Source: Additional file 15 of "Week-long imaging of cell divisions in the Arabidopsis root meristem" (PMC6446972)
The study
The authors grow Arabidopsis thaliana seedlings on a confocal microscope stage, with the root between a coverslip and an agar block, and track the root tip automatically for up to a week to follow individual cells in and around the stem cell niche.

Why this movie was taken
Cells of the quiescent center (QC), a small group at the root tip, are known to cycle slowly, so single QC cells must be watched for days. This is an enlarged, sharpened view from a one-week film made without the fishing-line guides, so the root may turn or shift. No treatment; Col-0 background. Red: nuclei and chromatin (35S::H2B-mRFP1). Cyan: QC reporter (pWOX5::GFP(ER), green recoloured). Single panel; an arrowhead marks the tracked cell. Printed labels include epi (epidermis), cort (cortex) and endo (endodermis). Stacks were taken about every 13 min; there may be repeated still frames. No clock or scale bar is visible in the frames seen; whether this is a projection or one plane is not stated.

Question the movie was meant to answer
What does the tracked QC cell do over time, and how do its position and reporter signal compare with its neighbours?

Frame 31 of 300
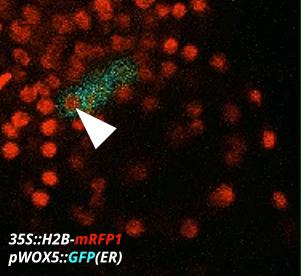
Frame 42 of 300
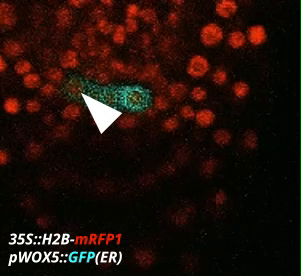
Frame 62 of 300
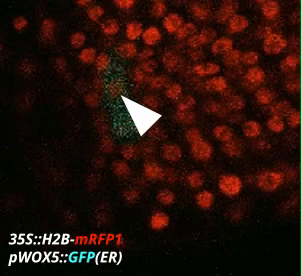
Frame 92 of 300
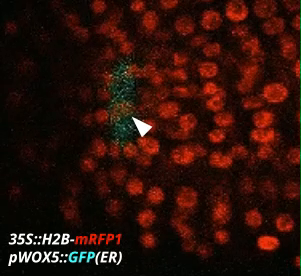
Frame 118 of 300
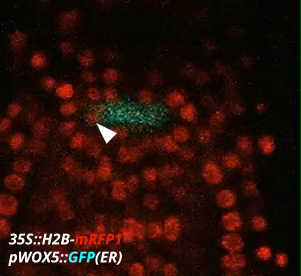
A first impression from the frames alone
The lineage swaps ends of the WOX5 row every half turn, as if the root rolls about its own axis once per coil. In a flat coil without twist, an end cell should stay at the same end of the row. Facing the cap, the strong GFP neighbours lie to the left of the tracked cell at frames 1-49, on both sides at 62-97, to the right at 103-140, on both sides at 145-153, to the left at 158-186, on both sides at 190-206, and to the right at 213-241. The exchange is gradual: between frames 62 and 97 the tracked cell shifts from one half of the row to the other. The two mid-row phases also differ: the tissue is dim at 62-97 and 190-206, but nuclei are crisp and bright at 145-158. This suits a peripheral QC cell carried from one side, through a deep position, to the other side, then through a shallow position and back. It would mean about one axial roll per heading turn. It would also explain why neighbour GFP peaks twice per turn, near 126-140 and 161-179, with a dip between. My notes blamed section and roll piecemeal but missed this regular alternation. Cell-file twisting accompanies skewing and coiling in other Arabidopsis roots; following it from a single QC cell would be informative. A full roll is inferred: a back-and-forth rock, or the arrowhead passing to another cell, could give the same sequence.

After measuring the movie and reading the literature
Coiling root tip also rolls about its axis
In one unguided Arabidopsis root that coiled on the microscope, the tip also turned several times about its own long axis, carrying a marked stem-cell-niche cell from side to side, and the roll reversed when the root briefly turned the other way.

Does the marked QC lineage really change sides of the WOX5 row, and does that mean the root rolls? In one root, yes to both; a fixed roll per coil and its cause are not established, and z positions, the decisive test, are unavailable.

The exchange is real: 3 crossings, near frames 73, 153 and 211, with almost all GFP to one side of the tracked cell between them (shares 0.97, 0.01, 0.99, 0.03). One cycle takes about 355 deg of turning. Nuclei are brighter and sharper at the middle crossing, as expected for a shallow pass between deep ones.

One cell in a chosen section cannot prove a roll, so I used the maximum projection of the same root (Additional file 5). In the root's own frame, near-side nuclei drift across it fastest at the midline and slower at the edges, as on a turning cylinder, and equally along the visible tip. The drift has the direction set by the turn in 24 of 24 time windows (23 of 24 without outline correction), including 2 of 2 in which the root turned the other way. Artificially turned frames give none. Integrated drift predicts which side the lineage is on (R2 0.91 raw, 0.84 corrected). Rocking, section choice and arrowhead swapping are therefore poor sole explanations.

Several results cut against the tidier claim of one roll per turn. Drift must be multiplied by 1.3-1.7 to fit the lineage, more than a simulated cylinder fully explains; unscaled, the fit is poor. At the fitted radius the week holds 2.7-3.6 rolls in 5.0 turns, and drift per degree of turn falls from 0.79 to 0.29. A tilted, precessing tip could contribute to the apparent roll. In a fishing-line-guided root, drift and heading are nearly unrelated (r = 0.27), so rolling does not require coiling; a guided cortical lineage also moves from side to middle.

The source paper says in words that roots twist, move cells away from the objective and coil, and that guides reduce this; Figs 2 and 3 and Additional files 4, 6, 8 and 9 plot no roll. Axial tip rotation that goes with turning direction is known (PMC3276130; PMC11579438), and reversible rotation is the title of a 1990 paper I could not read. What remains new is a time-resolved, multi-turn record in the niche of one plant. Practical inference: WOX5 brightness in this film should be compared among QC cells only at matched depth.

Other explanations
1. Rocking to and fro during coiling. Against: drift accumulates one way through steady turning and reverses only with the turn (24 of 24 windows). 3%.
2. Arrowhead passed to another cell in alternate half turns. For: dim frames cannot be checked. Against: gradual shifts, and independent nuclei predict the side (R2 0.84-0.91). Sole cause 3%; partial error affecting the ratio 15%.
3. Changing optical section or drift correction. For: oblique-looking sections at 1-42 and 161-172; tracking refocuses on the brightest plane (calls 17333-offset passage). Against: a maximum projection has no plane choice yet shows cylinder-like flow. Sole cause 4%; probably shapes brightness and GFP peaks.
4. Tip tilted toward the coverslip and precessing, showing its sides in turn with little spin in the laboratory frame. For: the lineage stays at image-left during horizontal phases, and heading at gain 0.95 predicts its side (R2 0.83). Against: near-longitudinal sections at 62-97 and 190-206 and a long projected root argue against a large tilt; drift per turn is not constant. Partial contribution 35%, sole cause 8%. Untested without z.
5. Cell-file twist without tip roll. Against: equal drift along the visible tip. 2%; twist further back is inferred, not seen.

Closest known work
Nearest: PMC3276130 (opened): skewing is often accompanied by left-handed rotation of the root tip about its axis, visible as cell-file rotation, with handedness correlating with direction. It cites Okada and Shimura 1990, whose title is "Reversible root tip rotation" (not read). Same: axial tip rotation tied to turning direction. Left as new: a time-resolved, multi-turn record in the meristem and niche of one coiling root.
PMC11579438 (opened): clockwise coiling on horizontal agar coincides with left-handed epidermal file rotation in Col-0; measured as file angles, not tip roll over time.
PMC6446972 (source, opened): twist and coiling in words only.
PMC7288464 (opened): coiling on horizontal plates; skewing with twisted files in the opposite direction.
PMC5286820 (opened for passages): only the Okada reference matched.
PMC5498147 (opened for passages): no axial root roll in the passages found.

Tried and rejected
A fixed roll-to-turn lock: rejected, because drift per degree falls about 2.7-fold across the film and gain 1 fits the lineage poorly (R2 0.07/0.34). Roll and turn as always coupled: rejected, because in the guided root (Additional file 7) windows of heading and drift correlate at only r = 0.27 (7 windows), with mostly the opposite sign relation to Additional file 5. Under-reading by the tracker as the full explanation of the gain: not sufficient. GFP peak timing as evidence of roll: not used, since depth, refocusing and saturation also act. First heading tracker for Additional file 5 locked onto the printed clock and was replaced. Frame scaling of 1.5 between movies: agreement 0.39 against 0.91 at 1:1. A check failed with an indexing error.

